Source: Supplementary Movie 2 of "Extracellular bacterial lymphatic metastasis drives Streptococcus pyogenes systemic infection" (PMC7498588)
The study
The authors inject S. pyogenes into the hindlimb muscle of mice and use bacterial counts, tissue sections and imaging of live, anaesthetised mice to examine how infection relates to lymph nodes, lymphatic vessels and blood.

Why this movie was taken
It is part of the intravital confocal imaging of the efferent lymphatic vessel that connects the inguinal and axillary lymph nodes, viewed through a skin flap. According to the paper's figure legend and methods, the mice are FVB/n females given 10^8 CFU of a hypervirulent strain (H1565) and imaged within about 1 h; the movie legend does not repeat the strain. Single panel, false colours: green, S. pyogenes stained before injection with the DNA dye SYTO 62; red, mouse cells labelled with Hoechst 33342 (DNA); blue, lymph labelled with FITC-dextran (2000 kDa). The white circles were added by the authors to point out green signal. Scale bar 20 µm. Frame interval not stated, and no clock is printed.

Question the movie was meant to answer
Is there bacterial signal in this vessel, and if so, where is it and does its position change over time?

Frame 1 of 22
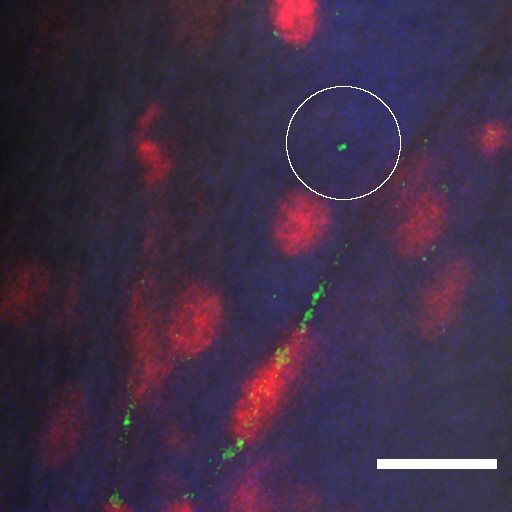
The system is a collecting lymphatic carrying lymph from the inguinal toward the axillary node. In such vessels, a thin endothelium is wrapped by contractile muscle, and pumping and one-way valves drive lymph forward. Nodes normally filter out microbes, so streptococci in an efferent vessel would mean some had passed through the node. The 2000 kDa dextran is too large to leave a lymphatic readily, so it marks lymph. Here it spreads as a haze behind the cells, including the circled area, and fades toward one side without a sharp vessel edge. One narrow, straight, dextran-poor band lies in line with a long nucleus, perhaps where a wall cell, fold or valve leaflet displaces lymph.

Hoechst shows host nuclei about 10 µm across, plus longer ones aligned along a shared oblique axis, probably endothelial or other wall cells. The circled SYTO 62 object lies where dextran is present, apart from any nucleus. At roughly 1.5 µm it fits a pair or short chain of cocci, suggesting free bacteria in lymph, although its depth relative to the wall is not shown.

Other SYTO 62 signal forms fine granules over an elongated nucleus and tapering from both its ends, outlining a spindle-shaped cell. These could be bacteria on or inside that cell, but equally dye passed to host organelles, or autofluorescent granules. The experiment asks which signal moves: lymph-borne bacteria should drift, while cell-associated material should stay put. One frame cannot show flow.

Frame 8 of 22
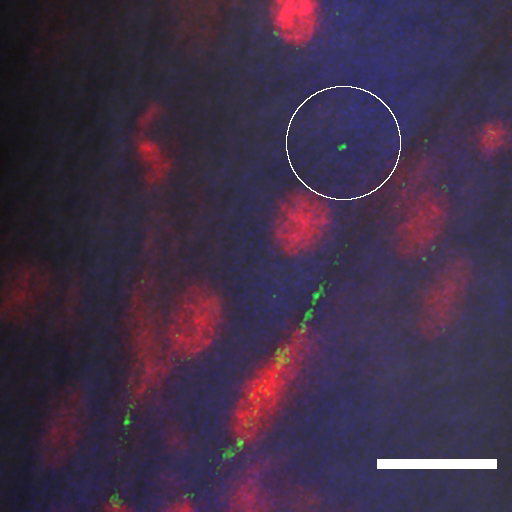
The vessel gives no new information here. The circled SYTO 62 object, the wall nuclei and the granules along the spindle-shaped cell are all unchanged, and so is the random grain in the weak dextran and Hoechst signal. A fresh image of living tissue would carry new grain, so this is one acquired image held on display.

The stillness therefore cannot show that the streptococci have stuck to the wall, that lymph has stalled or that the vessel is not contracting. My reading of bacteria free in lymph is neither weakened nor strengthened. Attachment would also need a molecular partner. The hyaluronan capsule of S. pyogenes is known to bind LYVE-1 on lymphatic endothelium (PMC4825007), but LYVE-1 is typically absent from collecting vessels (PMC13297582), so that route is not an obvious one in this efferent collector.

Whether the granules along the spindle-shaped cell are bacteria or dye-labelled organelles also stays open, since neither has had time to move. A genuinely new image is needed to test any of these readings.

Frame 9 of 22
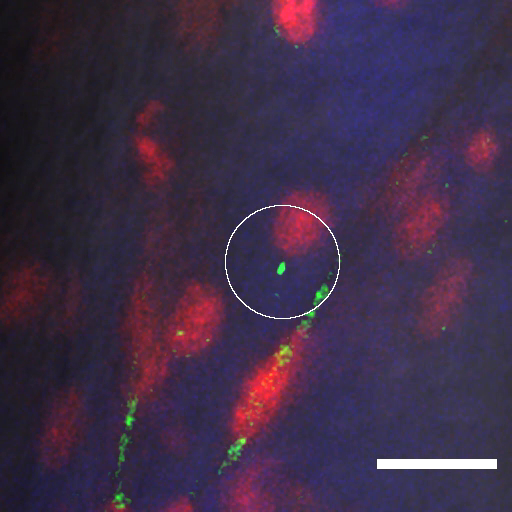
The circled SYTO 62 signal now behaves like bacteria loose in lymph. The earlier site is empty, and a brighter, roughly 1 by 2 µm object lies about 23 µm away, just beside a rounded nucleus. If it is the same pair or short chain, it moved roughly parallel to the long axis of the spindle-shaped cell, as lymph flow along the vessel would carry it, and turned on the way. Its different shape and brightness also allow a second bacterium arriving as the first left focus.

Most host nuclei hold their places to within about 0.5 µm, so tissue movement cannot explain the jump. One small, weakly granule-marked nucleus does shift, by almost 3 µm, perhaps a crawling leukocyte or a cell changing focus. A faint speck in the dextran-labelled area also stays within about 0.5 µm of its earlier place, so not every extracellular-looking particle was carried.

The granules stay along the same cells but rearrange in detail, and the strand beside another elongated nucleus fills in to about twice its labelled area. Organelle traffic or a slight focus change could do this.

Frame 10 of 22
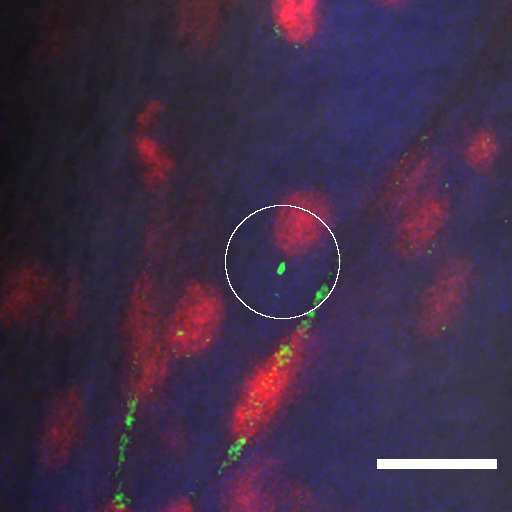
Nothing in the vessel visibly changes over this interval. The circled SYTO 62 object keeps its place, outline and tilt beside the rounded nucleus, and the host nuclei and dextran-labelled lymph also look the same. Even the fine granules along the spindle-shaped cells keep their pattern, although they differed in detail when the object appeared here. Stillness this complete probably means the same acquired image is being shown again, so it is not evidence that the streptococci have stuck or that lymph has stopped.

The position leaves one question open. The object lies only about 2 µm from the edge of the nucleus, close enough to be on or inside that cell's cytoplasm, which Hoechst does not show. Bacteria passing in lymph would fit equally well. If the object next leaves while the nucleus stays, free transport becomes more likely; if both stay through a genuinely new image, attachment or uptake would.

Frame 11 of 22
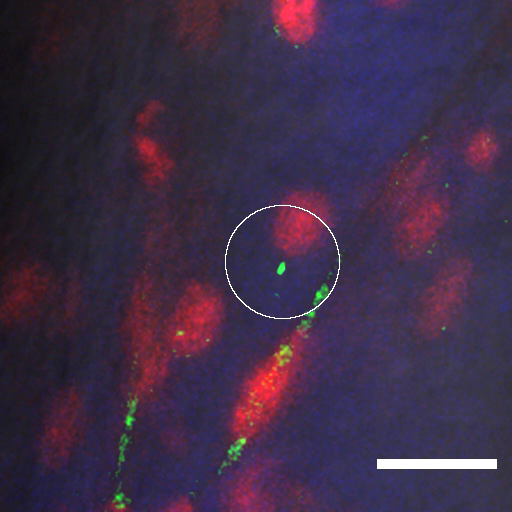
The vessel shows no visible change over this interval. The SYTO 62-labelled object, the host nuclei, the dextran-labelled lymph and even the finest granules along the spindle-shaped cells all match the previous moment. In living tissue, breathing and organelle movement would normally alter some of this detail, so this is probably still the same acquired image being held. It therefore adds no evidence that the streptococci are attached or that lymph has stopped. The only displacement so far remains the earlier jump to this site, and whether one bacterial pair or chain made it, or a second one arrived, is still open.

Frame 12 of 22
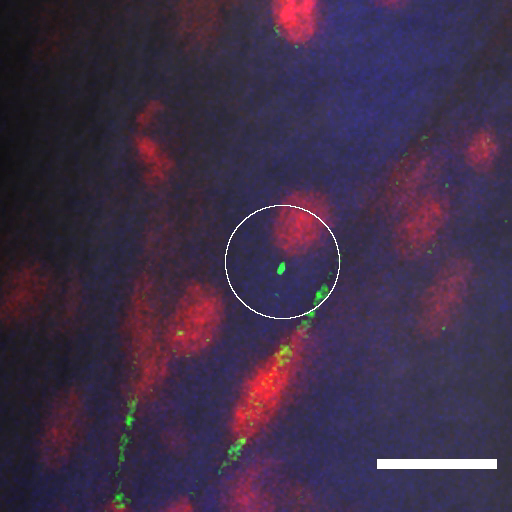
The vessel again shows no visible change. The SYTO 62-labelled object keeps its position and tilt beside the rounded nucleus, the granules along the spindle-shaped cells keep their pattern, and the irregular, two-part nucleus elsewhere in the field keeps its outline. Only faint variation in the weak Hoechst and dextran background differs, too slight to indicate lymph flow or wall contraction. This is still one held image, so it says nothing about how long the object stays here.

S. pyogenes is known to lack flagella and cannot swim. If the object is a streptococcal pair or short chain that made the earlier jump, moving lymph or possibly a host cell most likely carried it. Passive diffusion would probably need several minutes to cover such a distance, and with no clock it cannot be strictly excluded. Lymph remains the simplest explanation because the neighbouring nuclei did not travel with the object, but a second bacterium entering the focal plane is also possible.

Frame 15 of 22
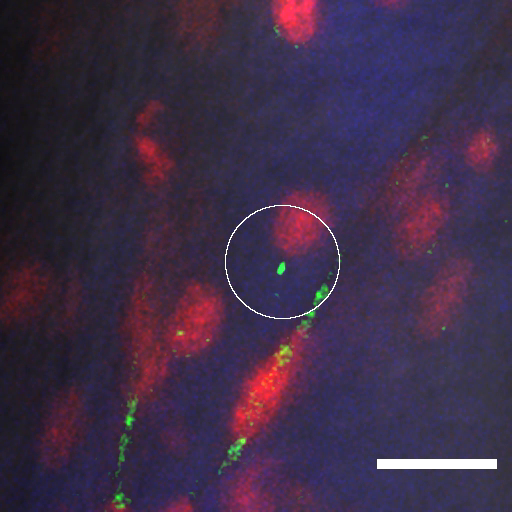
The vessel shows no visible change. The SYTO 62-labelled object, the host nuclei and the granules along the spindle-shaped cells all match the previous moment, as does the grain of the weak background, so this is still one held image and not a sign that lymph is truly still.

A dim speck about 4 to 5 µm from the object is more informative. A speck was already within about 0.5 µm of that place before the object's jump, so it did not travel with the object. It is probably fixed to the wall or lies outside the stream. That makes it more likely that the field holds both stationary and transported material, and means that a small spot in the dextran-labelled area is not by itself evidence of bacteria in flow. Its signal is weak and shared with the dextran label, so it may not be a bacterium.

The evidence so far comes from only two distinct moments, before and after the jump. Two positions are compatible with streptococci being carried along the vessel, but cannot show a steady direction or speed, or whether the same bacteria are seen twice.

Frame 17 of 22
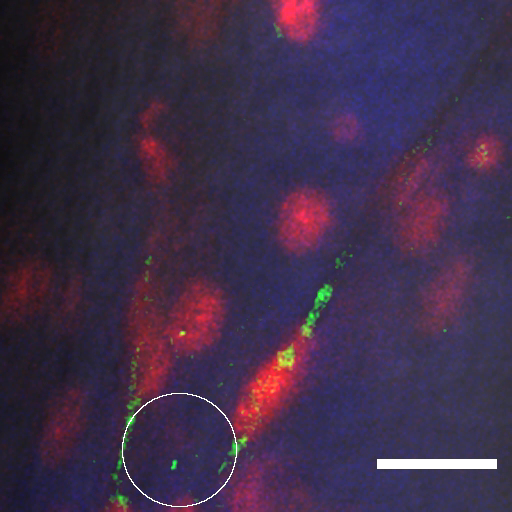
The SYTO 62-labelled object has left the rounded nucleus, which stays in place, so attachment to or uptake by that cell now looks unlikely and transport in lymph more likely. A similar object, about 1 by 1.7 µm and slightly two-lobed like a pair of cocci, lies about 37 µm away between the two granule-lined cells. If it is the same one, lymph probably carried it, as this second jump again runs roughly along the spindle-shaped cell's axis. Its smaller outline also allows a different bacterium.

A rounded nucleus about 5 µm across appears in the dextran-rich region. Efferent lymph is known to carry lymphocytes, but cells flowing in lymph in a companion recording displace the dextran and leave dark gaps. This nucleus leaves none, so a fixed or crawling cell entering focus, or one outside the lymph plane, fits at least as well as a drifting lymphocyte.

The wall nuclei shift by under 1 µm, far too little to explain the jump. The granules stay with their cells but rearrange and extend the strands, and they become more prominent over one small nucleus, through organelle movement or slight refocusing. That favours cell-held material over bacteria in flow.

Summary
An efferent lymphatic carries lymph from the inguinal to the axillary node, and anything the first node fails to filter can travel with it. Streptococci lack flagella, so displacement most simply needs moving lymph. No frame interval is given, and the 22 frames hold only three distinct images (1–8, 9–16 and 17–22), so timing is by frame number. In the first, a roughly 1.5 µm SYTO 62-labelled object, the size of a pair or short chain of cocci, lies where dextran is present. In the second, a similar object lies about 23 µm away, beside a rounded nucleus. In the third it is gone from there, and another lies about 37 µm further on. The two steps point within about 3 degrees of each other, close to the spindle-shaped cell's axis, while most host nuclei move under about 1 µm. Transport in lymph therefore fits better than tissue movement or attachment. Granular signal stays along the spindle-shaped cells but rearranges, suggesting cell-held material. No wall contraction is visible, though three images could easily miss one.

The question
Partly. Signal consistent with bacteria is present in the dextran-labelled region, and its position differs between the three images, along a nearly straight path of about 60 µm. The repeated frames add no independent evidence, so apparent stillness within each block says nothing about attachment or stalled lymph. The movie cannot show that one object made both steps, since its shape and brightness change and the authors chose what to circle. It gives no speed, does not show which node lies upstream, and does not define the vessel edge. In a companion movie the lumen is about 75–80 µm wide, close to this 85 µm field, so a view along the face of one vessel could lack an edge; depth is not shown either. SYTO 62 labels DNA, so neither identity nor viability is proved. Most of the remaining signal follows host cells and may not be bacterial.

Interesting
First, the object stays compact in every image, whereas in a companion movie a labelled cell in flow is once drawn out to almost 50 µm. This suggests that the object moves slowly relative to the scan, perhaps near the wall or between pump strokes. A dim speck near its second site was already there in the first image, so stationary material lies close to the path. The unequal steps could reflect pulsatile flow, but only if the images are evenly spaced. Confidence is low; timed high-speed imaging with inert beads would test it.

Second, granules line both ends of the spindle-shaped cells and overlie one nucleus. They could be attached or ingested bacteria, dye-loaded organelles or autofluorescent granules. The authors' supplement reports that SYTO 62 applied directly to mouse blood cells stains nuclei without puncta, which counts against simple dye transfer but does not test wall cells. It also describes some streptococci as adhering to the vessel wall in another movie. The usual candidate receptor, LYVE-1, is typically absent from collecting vessels (PMC13297582), so such adhesion may use something else. I am confident the granules are cell-associated, but not of what they are. Unstained-bacteria and dye-only controls, wall-cell and macrophage markers, and a fluorescent-protein strain would separate these.

Third, a small nucleus overlaid by granules shifts about 3 µm between the first and second images while its neighbours barely move, and its granules are clearer in the third. It may be a crawling leukocyte carrying label, although refocusing could contribute. The nucleus newly visible in the third image leaves no gap in the dextran, unlike cells flowing in lymph in the companion movie, so a lymphocyte drifting in the imaged lymph is not well supported. Confidence is low; z-stack tracking with leukocyte markers would test both.

